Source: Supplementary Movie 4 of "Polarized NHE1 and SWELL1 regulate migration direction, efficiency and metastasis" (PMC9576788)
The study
The authors study two membrane proteins involved in cell volume regulation, the Na+/H+ exchanger NHE1 and the chloride channel SWELL1 (LRRC8A). They lower one or both by shRNA knockdown and test what this does to human breast cancer cells in narrow channels, in spheroids and in animals.

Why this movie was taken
It is part of the spheroid experiments. Multicellular spheroids of MDA-MB-231 cells were grown in Matrigel, isolated, and placed on a flat (2D) surface coated with collagen I; a companion movie uses spheroids embedded in 3D collagen gel. Left panel, "SC": scramble control shRNA. Right panel, "Dual-KD": knockdown of both NHE1 and SWELL1. The images are greyscale transmitted light, apparently phase contrast, with no fluorescent marker. The printed clock (h:min) runs from 00:00 to 07:20; 23 frames, which fits one every 20 min. Scale bar 50 µm.

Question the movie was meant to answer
How do the spheroids and their cells behave over time on the collagen-coated surface, and is there any difference between the two panels?

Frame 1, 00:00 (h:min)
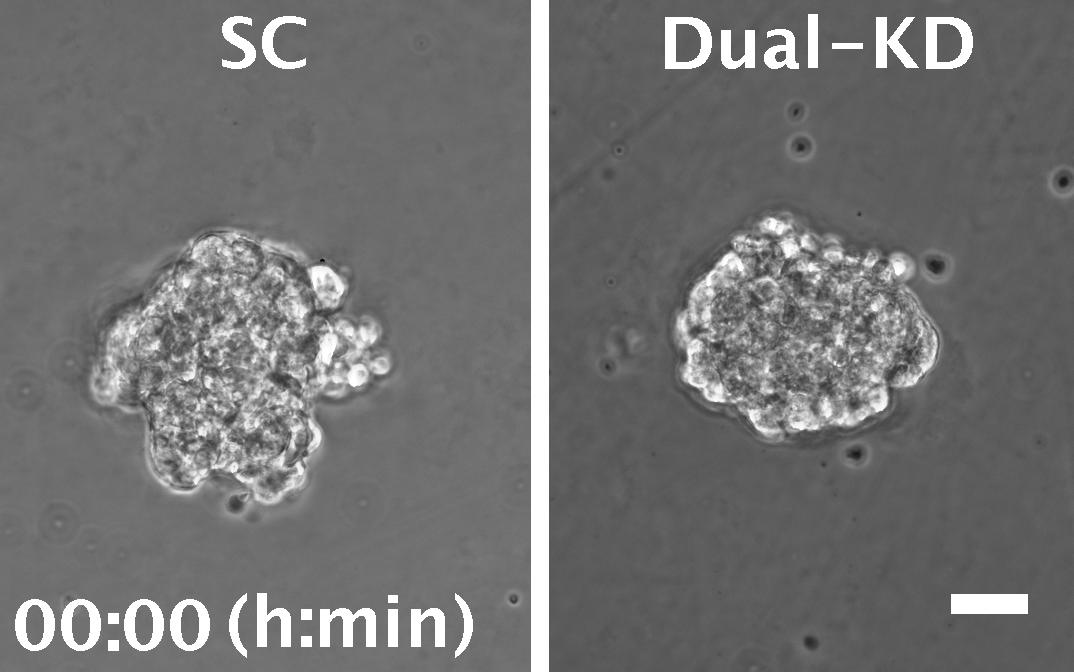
Each spheroid is a ball of MDA-MB-231 cells, a mesenchymal-like, invasive breast cancer line whose cells hold together only loosely, now moved from Matrigel to collagen I. On collagen, such cells normally bind through integrins such as α2β1, push out actin-driven protrusions, and pull themselves off the aggregate, so dispersal pits adhesion and traction against cell–cell cohesion. NHE1 imports Na+ and exports H+, which draws in water, raises internal pH and supports actin and adhesion turnover; SWELL1 releases Cl- and organic osmolytes, letting cells shrink. In other work, NHE1 sits at the leading edge of MDA-MB-231 cells in narrow channels and its depletion slows them [PMC9646524]. Here the surface is open, so the movie probes whether losing both proteins affects detachment and spreading without confinement.

Both spheroids are still compact, with no flattened cells or clear protrusions on the surrounding collagen. The control is the larger, about 175 µm in mean diameter against about 160 µm, and is lobed, with a bright cell and a cluster of small round bodies at one side, perhaps loosely attached or dying cells or blebs. The dual-knockdown spheroid is a more regular oval rimmed by rounded, refractile cells. These sizes and shapes probably reflect growth or isolation, so they are a starting difference and not yet a knockdown effect.

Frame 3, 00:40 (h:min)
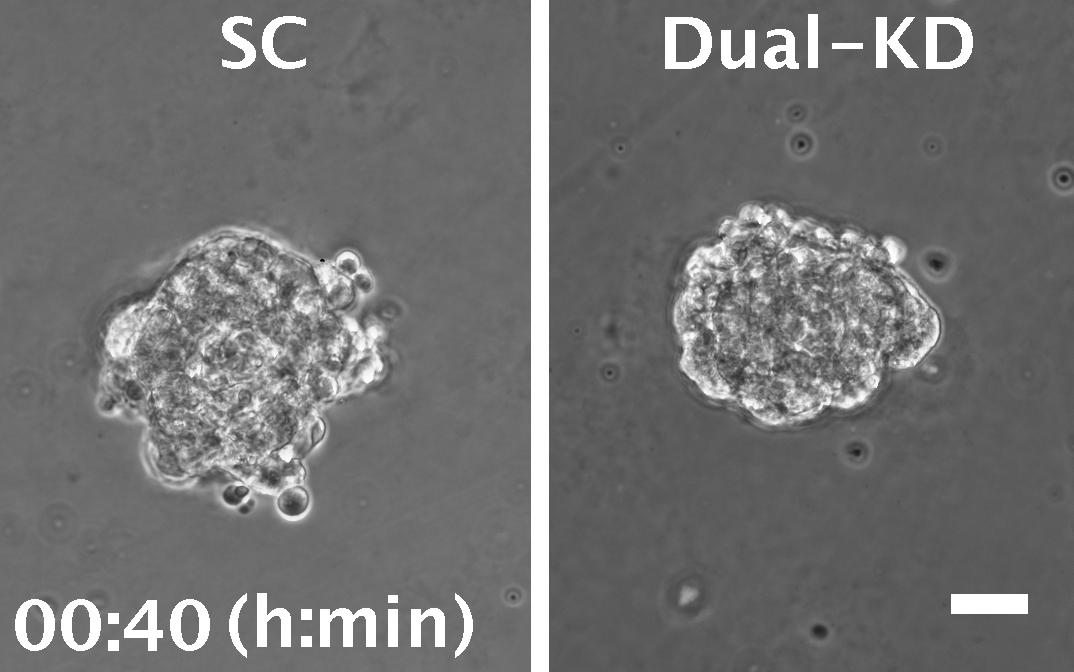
Both spheroids are still settling onto the collagen, and their cells are rearranging at the surface without yet crawling outward. The control is the more active in shape: its clefts become shallower and its outline rounder, as cells shift within the aggregate or sag onto the substrate. The cluster of round bodies at its side now sits closer to the main mass, so at least some of it is probably attached living cells.

Smooth, round, clear-looking bodies also bulge from the control. One about 20 µm wide appears at the lower edge by 00:20 and persists, and smaller ones later form beside the formerly bright cell. Ordinary pressure-driven blebs usually retract within minutes, so the lasting one may be a swollen or dying cell, or a living cell rounded up.

The dual-knockdown spheroid keeps its oval form and side lobe, but the whole body shifts by about 11 µm past particles that stay still, while the control hardly moves. It is therefore probably not yet firmly anchored, although rolling or tilting would look similar. Neither spheroid shows clear flattened lamellipodia, so a knockdown effect on spreading cannot be judged yet.

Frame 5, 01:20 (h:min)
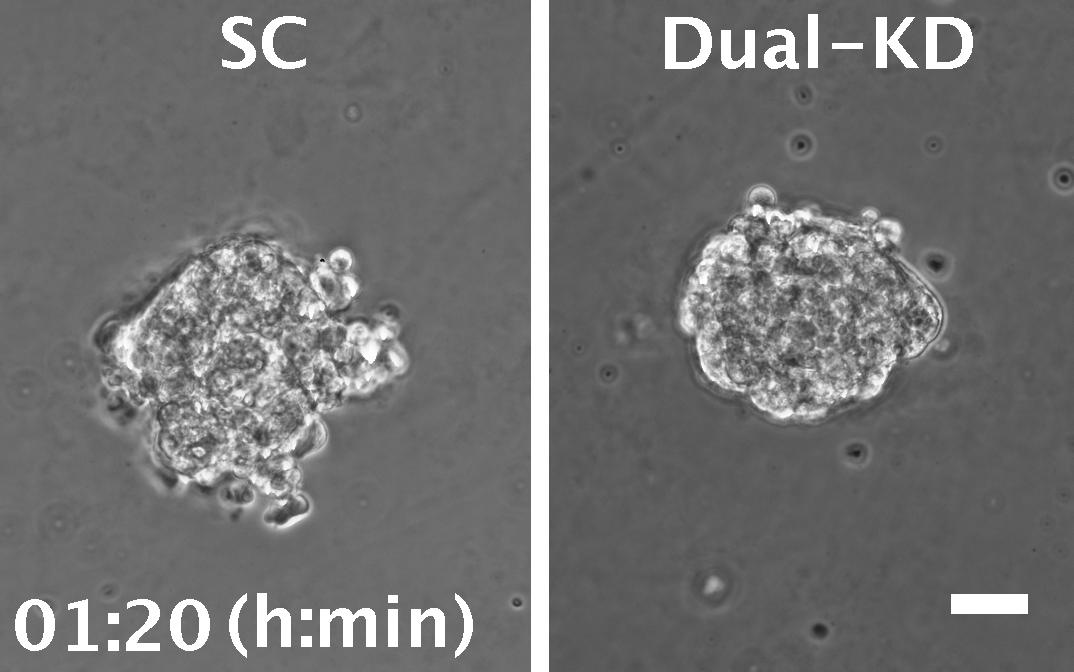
The control spheroid's edge cells are starting to loosen and change shape, probably the first step from sitting on the collagen to gripping it. By 01:20 dark crescents with thin margins show beneath the rim at two sites on the side away from the round-cell cluster, perhaps the first cells to flatten, though they are out of focus. The cluster itself reaches farther from the main mass, and some of its round bodies have become angular. At the lower edge the smooth body is still round at 01:00, but by 01:20 an elongated body about 25-30 µm long lies in its place. If this is the same body, it could be a living cell polarizing or dividing, or a dying one collapsing; it could also have drifted off, exposing a neighbour. Broad, thin lamellipodia are still not clear.

The dual-knockdown cells stay packed. The cleft beside their side lobe becomes shallower, suggesting that cohesion or surface tension still dominates. The spheroid has now slid about 16 µm from where it started, with little change in outline, which again suggests weak anchoring. One clear dome, nearly 20 µm wide, appears on the upper rim by 01:00 and persists, so such bulges are not unique to the control. The panels are diverging, but with one spheroid each, the control's looser starting edge could explain it.

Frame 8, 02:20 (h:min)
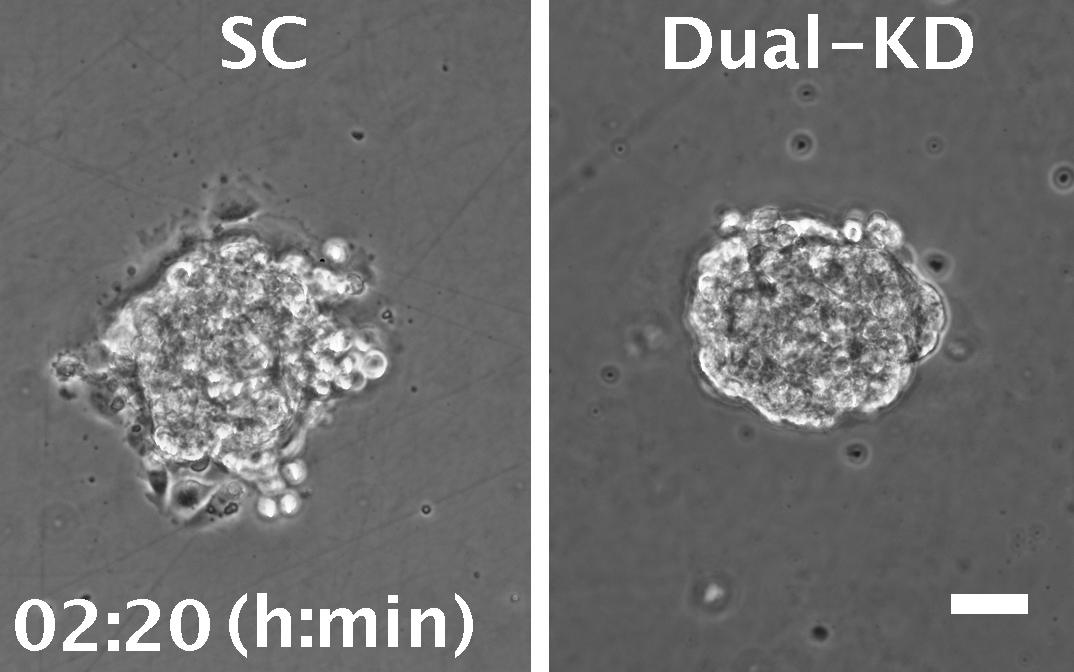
The control cells have begun gripping the collagen and spreading outward, so at this spheroid's edge adhesion and traction are starting to beat cohesion. From 01:40 a dark, thin cell lies beyond the upper edge, and along the lower edge flattened cells broaden through 02:20, one about 30 µm across with a dark centre and thin margins. This probably reflects integrin engagement followed by Rac/Arp2/3-driven actin protrusion. The focus dropped to the substrate in this panel at 01:40, so some spreading may have started earlier than it appears. Spreading is uneven: cells in the side cluster and a lower group stay round and bright, so are weakly attached, perhaps dying or dividing.

The elongated body did not spread; two similar round bodies lie at its place by 02:00. Division would give this sequence, but rounding beside a neighbour would look the same.

The dual-knockdown spheroid stays compact. A dark seam forms at the base of its side lobe, leaving it as a smooth cap by 02:20, and its clear dome gives way to small round cells or blebs, with no visible flattened cells. After peaking near 17 µm at 01:40, the whole spheroid's slide partly reverses, so it still seems free to move. Impaired spreading fits, but slower settling or a higher focal plane could too.

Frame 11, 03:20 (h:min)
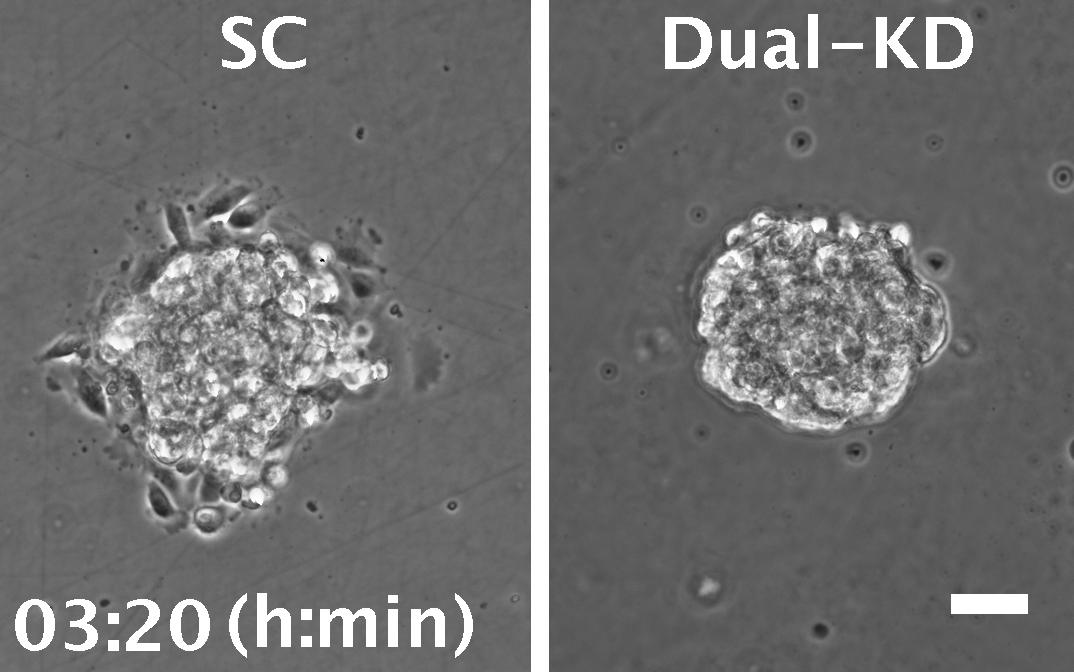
The control spheroid is now dispersing: more of its edge cells bind the collagen, elongate and begin to separate from the aggregate. Above the upper edge, one flattened cell becomes at least three spindle- or wedge-shaped cells by 03:20, and others spread on the side facing the round-cell cluster. Beyond that cluster a very thin margin creeps out from 02:40, and by 03:20 a faint, flat patch about 35 µm long lies past its tip, probably the lamella of an extremely flat cell. At the opposite side, a small ragged body becomes a pointed cell aimed outward, suggesting that polarization follows attachment. Cells probably crawl out from beneath the rim, although division could add some. The thick core persists, so this is edge shedding and not collapse. Attachment is reversible: the broad cell at the lower edge spreads until 03:00, then rounds up, perhaps to divide or because its adhesions fail.

The dual-knockdown spheroid stays compact, with only rim cells shifting and no visible flattened cells. Its smooth side cap remains distinct. Cohesion still outweighs traction here, but delayed or poor substrate contact could look the same.

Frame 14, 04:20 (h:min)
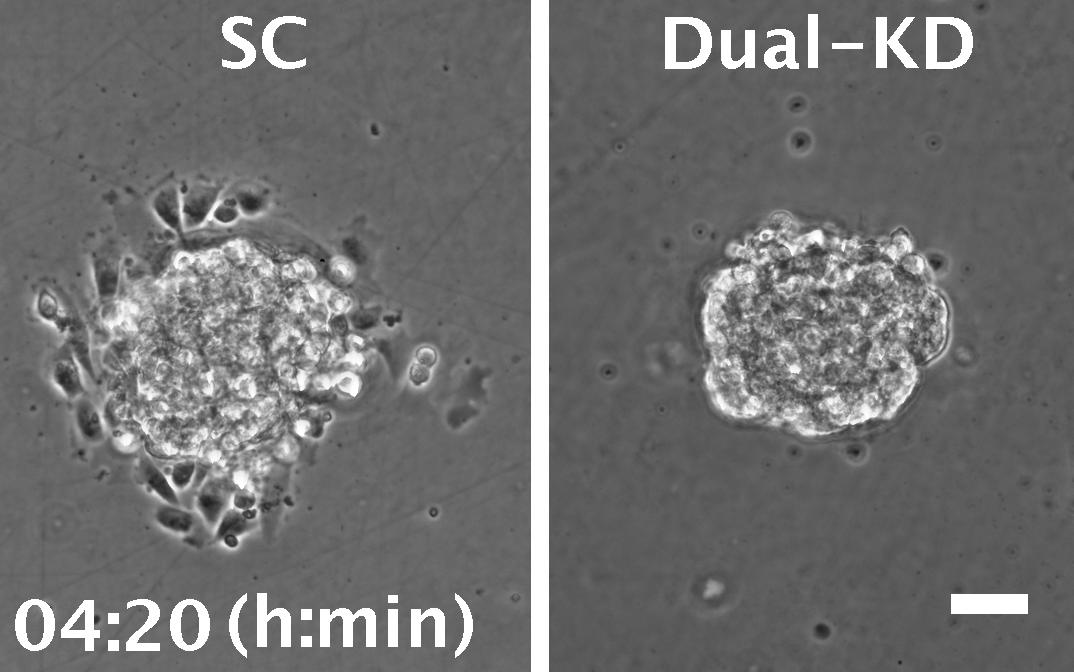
The control spheroid keeps shedding cells, and attached cells now form partial fringes on several sides of its thick core. The farthest pioneer is the very flat cell beyond the round-cell cluster: its thin margin breaks into broad lobes and advances about 25 µm in the hour, as expected for actin-driven lamellar protrusion. On the side opposite the cluster, a few edge cells become a row of dark, flattened cells, probably as more crawl from beneath the rim and grip collagen. Outward progress there is uneven: the pointed cell rounds up by 03:40 and gains little ground. At the lower edge, the rounded cell's site holds a spread, wedge-shaped cell by 03:40. If it is the same cell, this favours temporary adhesion loss over death; division is not resolved.

Two round bodies appear beyond the side cluster at 03:40 as its tip shortens, so they probably broke away. They stay paired and rounded just behind the advancing lamella, so they may have been carried by it or drifted there.

The dual-knockdown rim forms more small, round bulges, but its size barely changes and no flattened cells appear. The whole spheroid keeps sliding back toward its starting place. Its surface is therefore still dynamic, without visible conversion to outward spreading; poor substrate contact remains possible.

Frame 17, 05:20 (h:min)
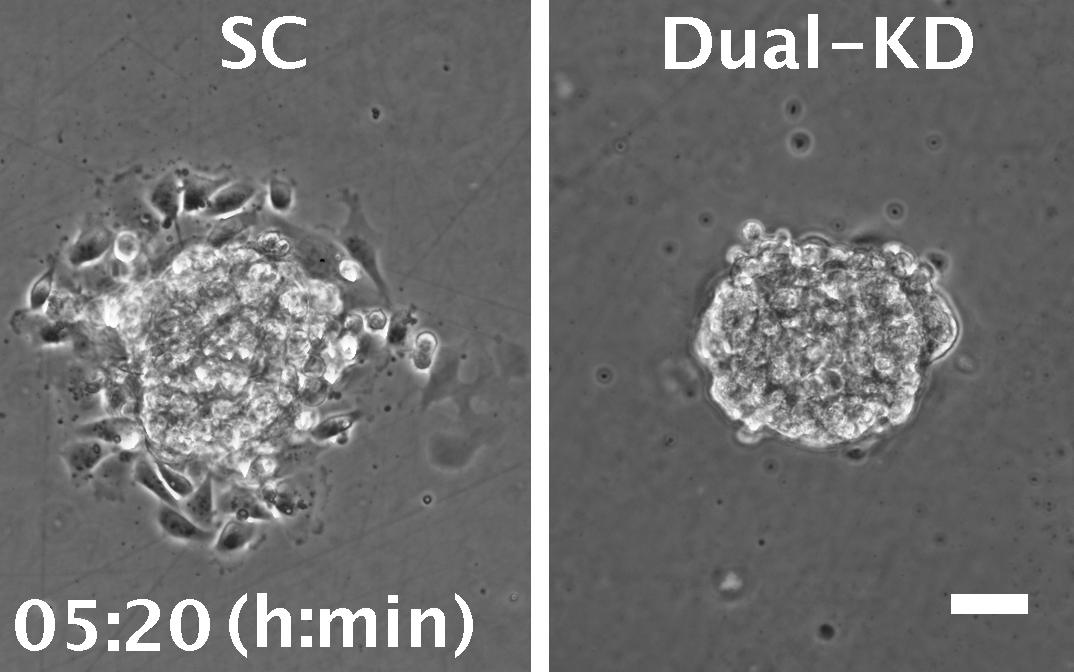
The control spheroid is now surrounded by a nearly continuous fringe of attached cells, as recruitment fills the gaps while most of the front holds its place. Upper and lower cells gain little distance, and new flattened cells appear along the previously sparse sides. Near the round-cell cluster, a dark patch at the upper shoulder becomes a long, thin-margined cell by 05:20, suggesting strong adhesion and actin-driven spreading. The exception is the very flat cell beyond the cluster, whose lobed lamella keeps advancing at about 25 µm per hour.

Adhesion keeps cycling: the outward-pointing cell on the opposite side is round at 04:40 and spindle-shaped by 05:20, and a lower-edge cell rounds briefly at 05:00. The quick return without visible daughters favours a temporary loss of grip over division. The detached pair draws together into one two-lobed, still rounded body, and a dark cell from the cluster sends a thin process toward it.

The dual-knockdown spheroid still shows mainly small, round rim bulges. From 05:00, however, a thin, dark strip about 15-25 µm long lies along its upper rim, possibly a first cell flattening there, although the spheroid's edge shadow could contribute. The body has also nearly stopped sliding, which would fit firmer contact. Poor substrate contact remains possible elsewhere, and surface bulging alone does not show crawling.

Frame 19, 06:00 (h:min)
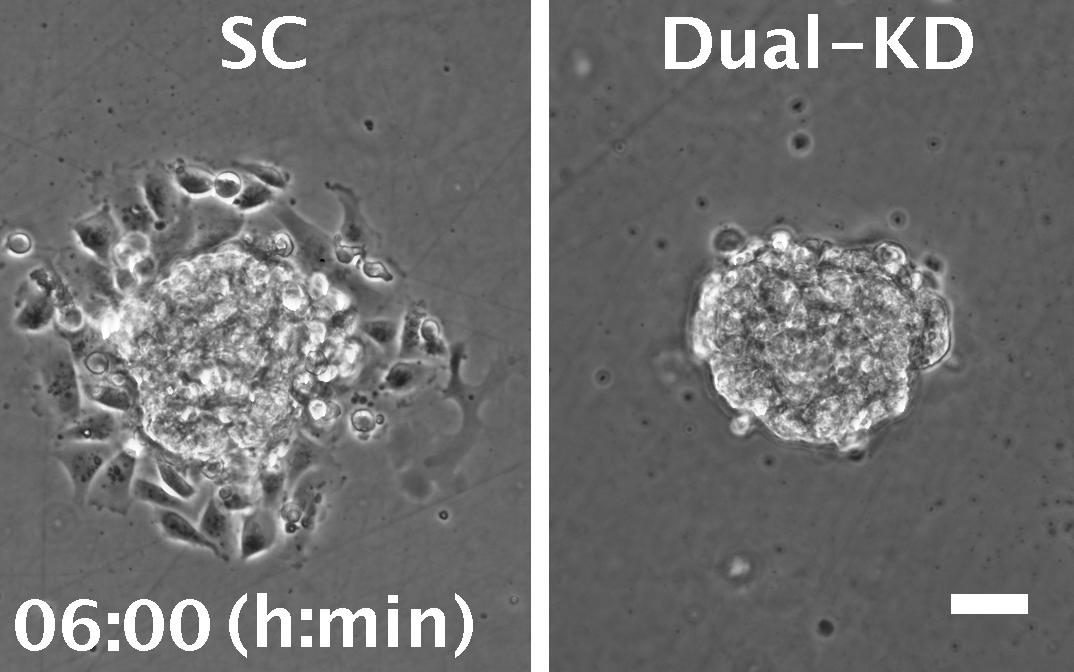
The control cells are still being recruited onto the collagen, and the fringe is filling in. On the side opposite the round-cell cluster, small dark cells give way to broad, polygonal or wedge-shaped ones by 06:00. The cluster itself loosens, as flattened cells crawl out from it and reach the detached two-lobed body near its tip. Half of that body turns dark and angular by 06:00 while the other half stays round, so it has probably re-attached in part. Beyond it, the very flat cell becomes dark and branched, probably as its lamella retracts between the lobes.

Rounding continues as well. The outward-pointing cell rounds by 05:40, and a round body lies farther out by 06:00, so it probably lost its grip. At the upper shoulder, a round cell with blebs is replaced by two adjoining lobed bodies, which could be cytokinesis, though blebbing or two neighbours would look similar.

The dual-knockdown spheroid reshapes a rim bulge into a clear dome and flattens its side cap slightly. The dark strip along its upper rim widens at 05:40, then thins again by 06:00, as a tentative, poorly held contact might. No cell separates or clearly crawls outward, so bulging still does not lead to dispersal.

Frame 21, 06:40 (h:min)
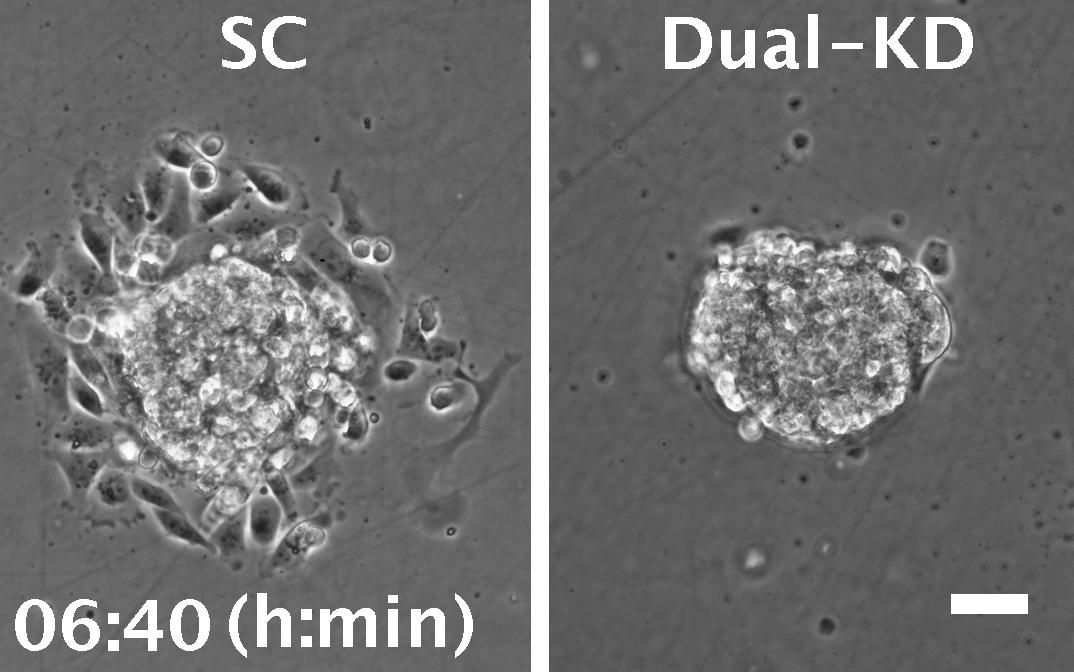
The control cells keep cycling between spreading, crawling and rounding, and the upper fringe now pushes outward by roughly 20-25 µm, so here the front itself advances as well as filling in. On the side opposite the round-cell cluster, some attached cells narrow into spindles, while the branched cell beyond the cluster draws out into a long shape with thin processes, probably as actomyosin contraction and protrusion polarize it. The adjoining bodies at the upper shoulder become two smooth, similar-sized round cells, which strengthens the cytokinesis reading, although chromosomes are not visible. The outlying round body leaves the field by 06:40, consistent with a cell or fragment that lost its grip.

The dual-knockdown core barely changes, but its upper dome gives way to a dark, flattened patch by 06:20. At the opposite shoulder a thin strip reaches at 06:20 toward a particle that had stayed still on the substrate, and by 06:40 an angular body about 25 µm long covers that spot, separate from the rim; a cell has probably crept out and spread there. A thin, dark wedge also appears beneath the side cap. These may be early collagen contacts, so attachment could be strongly delayed and not absent; a focus change remains an alternative.

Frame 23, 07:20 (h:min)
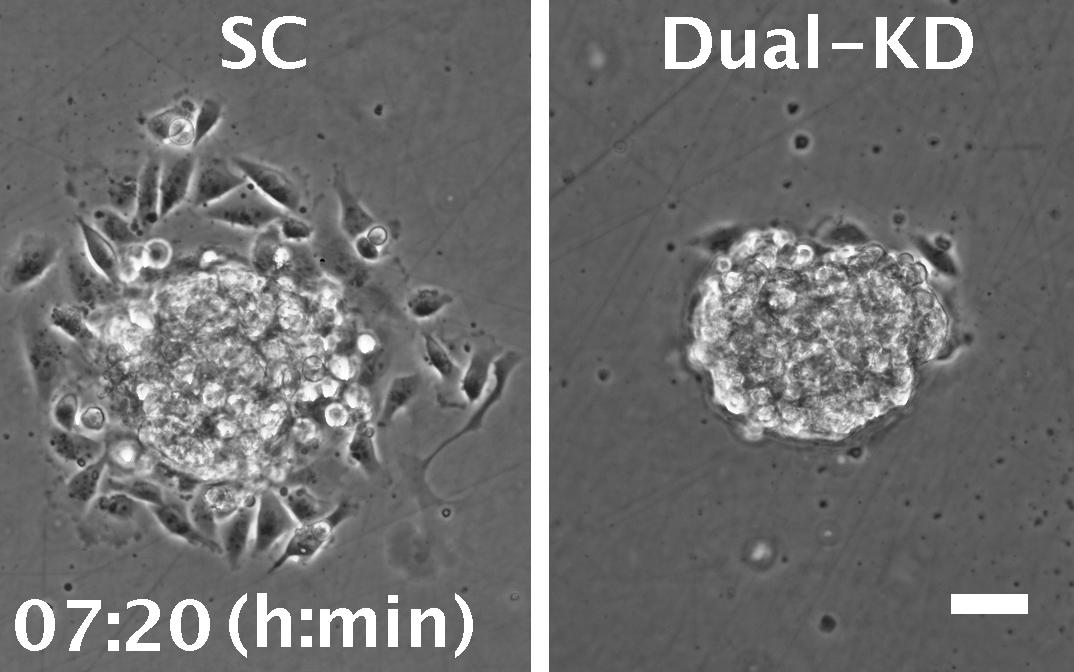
The control cells have moved from fringe-building to individual escape, as some front cells break contact with those behind. The small group at the upper front advances roughly 15-25 µm and leaves a gap; one of its rounded cells spreads into a wedge, while another still appears to ride along, round. Beyond the side cluster, a formerly rounded cell becomes elongated, and the process-bearing cell trails a long, thin tail, suggesting slow rear release. At the upper shoulder, one of the paired cells darkens and spreads while the other stays round, as expected for daughters re-attaching after mitosis. The thick core persists as a reservoir.

The dual-knockdown spheroid now has convincing attachments: the angular body is a dark spindle about 35 µm long, and flattened cells lie at two other sites along the upper rim, one where the faint strip was. Contact is still unsteady, because the wedge beneath the side cap withdraws by 07:00 and a thin, pointed process extends outward from the cap instead by 07:20. Lasting, complete failure to contact collagen is therefore unlikely. Double knockdown fits delayed, reduced dispersal, not abolished spreading, but one spheroid per condition cannot exclude differences in settling or starting cohesion.

